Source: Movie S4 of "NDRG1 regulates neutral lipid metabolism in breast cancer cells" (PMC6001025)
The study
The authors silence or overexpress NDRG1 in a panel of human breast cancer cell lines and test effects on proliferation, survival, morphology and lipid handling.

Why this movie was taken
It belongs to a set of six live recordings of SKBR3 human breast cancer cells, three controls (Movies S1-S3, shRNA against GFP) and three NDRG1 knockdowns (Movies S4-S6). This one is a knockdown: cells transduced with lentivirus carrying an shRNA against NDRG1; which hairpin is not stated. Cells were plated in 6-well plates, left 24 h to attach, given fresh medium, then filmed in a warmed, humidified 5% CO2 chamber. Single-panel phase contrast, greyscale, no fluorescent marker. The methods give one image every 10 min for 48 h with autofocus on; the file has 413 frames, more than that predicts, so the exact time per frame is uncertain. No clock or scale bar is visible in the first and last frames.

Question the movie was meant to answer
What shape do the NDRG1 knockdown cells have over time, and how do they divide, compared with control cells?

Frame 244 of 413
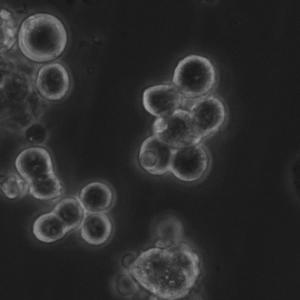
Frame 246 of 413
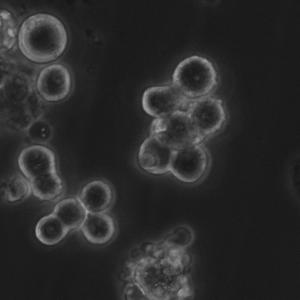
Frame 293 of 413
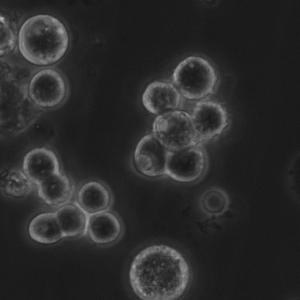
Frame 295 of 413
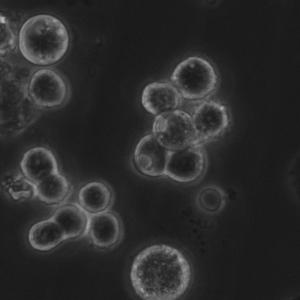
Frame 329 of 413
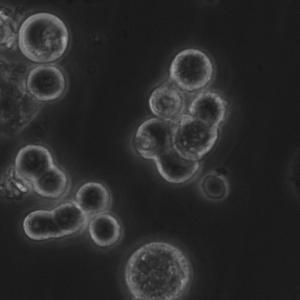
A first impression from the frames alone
Late-division-like giant pair merges, blebs violently, reseals and survives to the end. Frames: two large lobes joined at a neck become one mass by about frame 243. It is a heap of blebs at 246, has a continuous outline by about 250-259, tapers at 266-271, and is a granular sphere from about 277 to 413. Inference: furrow regression after polar blebbing, giving a binucleate cell, fits best. By eye it is about 1.5 times as wide as ordinary round cells, which for a sphere is more volume than two of them. The parent may therefore have been polyploid already, implying repeated failure. Established: failed cytokinesis doubles ploidy. Limits: furrow onset was outside the field, no nuclei are resolved, and it may be flattened. Fusion or overlap of neighbours remains possible.

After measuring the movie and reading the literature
A giant dividing-looking cell rejoins into one
In one movie, one very large, loosely attached breast cancer cell seems to pinch almost in two, bubbles violently and becomes one big body again that stays whole to the end, and cells given a control hairpin in the same study appear to do something similar.

What could not be tested comes first. Nuclei and membranes are unlabelled, and the cell enters the field already two-lobed, so sisterhood, binucleation, polyploidy and cause are all inferred. There is one event.

The event itself is plain in the pixels. At frames 238-240 two large lobes meet at a tight waist, each with bulges on the side away from it, which resembles a cell late in division. By 241 the waist is a broad bridge, by 243 there is one body, and at 245-247 a heap of blebs. A cleft returns at 247-248 and closes at 249. From 250 onward no dividing wall was seen.

The sphere at 276-300 has a radius of 28.9-30.0 px; adding the two lobe volumes predicts 28.8-31.2 px. This fits both lobes being inside. The match is not exact proof: the image edge cuts the right lobe, and a pale sphere is shed that would account for about a fifth of the volume if it came from this cell. Each lobe is as large as the one normal mother cell measured (23.2-24.3 px). That fits a double-sized parent, and equally fits fusion of two ordinary rounded cells.

Other findings cut against healthy survival. A second rough phase at 261-267 leaves debris, and the sphere later swells by about 45% in volume. Its contents move, but loose debris scores the same. 'Stays intact for 137 frames' is all that can be said.

Violent blebbing is not abnormal here: both completed divisions examined closely bleb hard, one ordinary cell in this movie and one granular giant in S5.

The key comparison is control movie S3. A doublet with a clear boundary becomes one spread cell at 41-45, and after rounding up that cell forms three lobes at 213-215 but only two cells at 217; overlap is possible there too. So similar merging is seen in 1 of 3 controls and 1 of 3 knockdowns. No clear case was seen in the other four movies at coarse sampling. Divisions were not all counted, so no rates follow.

The paper reports fewer divisions and persistent rounding, and nothing found in its text, Fig. 3 or the text of Additional file 1 mentions failed cytokinesis. Failed division of detached doublets and furrow instability with polar blebs are already described. I judge furrow regression most likely (about 60%), fusion next (20%). This is an unreported single case of a known process, with no evidence that NDRG1 loss causes it.

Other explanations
1. Fusion or cell-in-cell of two non-sister rounded cells, about 20%. For: lobe size equals a normal mother; in the upper cluster of the same movie two long-separate cells become one granular mass between 222 and 330, with overlap not excluded. Against: bulges on both far sides at once, speed (about 4 frames), reappearing cleft.
2. A mitotic cell that is dying, about 12% as the main account, and possible as the later fate. For: debris at 262-270, +45% swelling, falling texture motion late. Against: smooth bright outline for 137 frames; 1 granular giant in S5 divides, so granularity alone is not a sign of death.
3. Two intact cells pressed or stacked with a hidden wall, about 8%. For: in control S1 a septum fades at about 61-89 and is seen again by 110. Against: no wall or notch seen in the frames viewed from 250 to 413; circle fit error 0.05-0.4 px at 276-320, though 0.6-1.3 px late.
4. Imaging artefact, under 1%: stage shifts move everything together and neighbours look unchanged.

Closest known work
Nearest opened: PMC3741384 (passages read). Detached two-lobed cells stuck in late cytokinesis can, on re-attachment, lose the constriction and become binucleate (about 19%). Same: a poorly attached doublet becomes one cell. Differs: GD25 mouse fibroblast-like cells, nuclei scored, no NDRG1; here the cell did not visibly attach.
Also opened: PMC8065111 (passages read). Polar blebs relieve pressure imbalance, and imbalance destabilises the furrow. Same: blebs with furrow loss. Differs: HeLa, DIAPH1 depletion.
Abstract only: PMC11090133 (late regression, human hepatocytes) and PMC4910772 (binucleation in MDA-435 cells with nanotubes).
Left as new: only that one such event occurs, unreported, in this SKBR3 NDRG1-knockdown movie. Searches for NDRG1 with cytokinesis, polyploidy or spindle checkpoint gave no direct match.

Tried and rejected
Area segmentation of the giant was clipped by the image edge and replaced by circle fits, which failed at frames 330, 354 and 412. Texture turnover as a life/death test was inconclusive: moving debris scores like the giant. Granularity as a sign of death was rejected because 1 granular giant in S5 divides. Specificity to knockdown was rejected because control S3 does it too. No nuclei could be resolved in the sphere. A time scale could not be set: 413 frames against about 289 predicted. A per-group failure rate was not obtained, because divisions were not all counted.

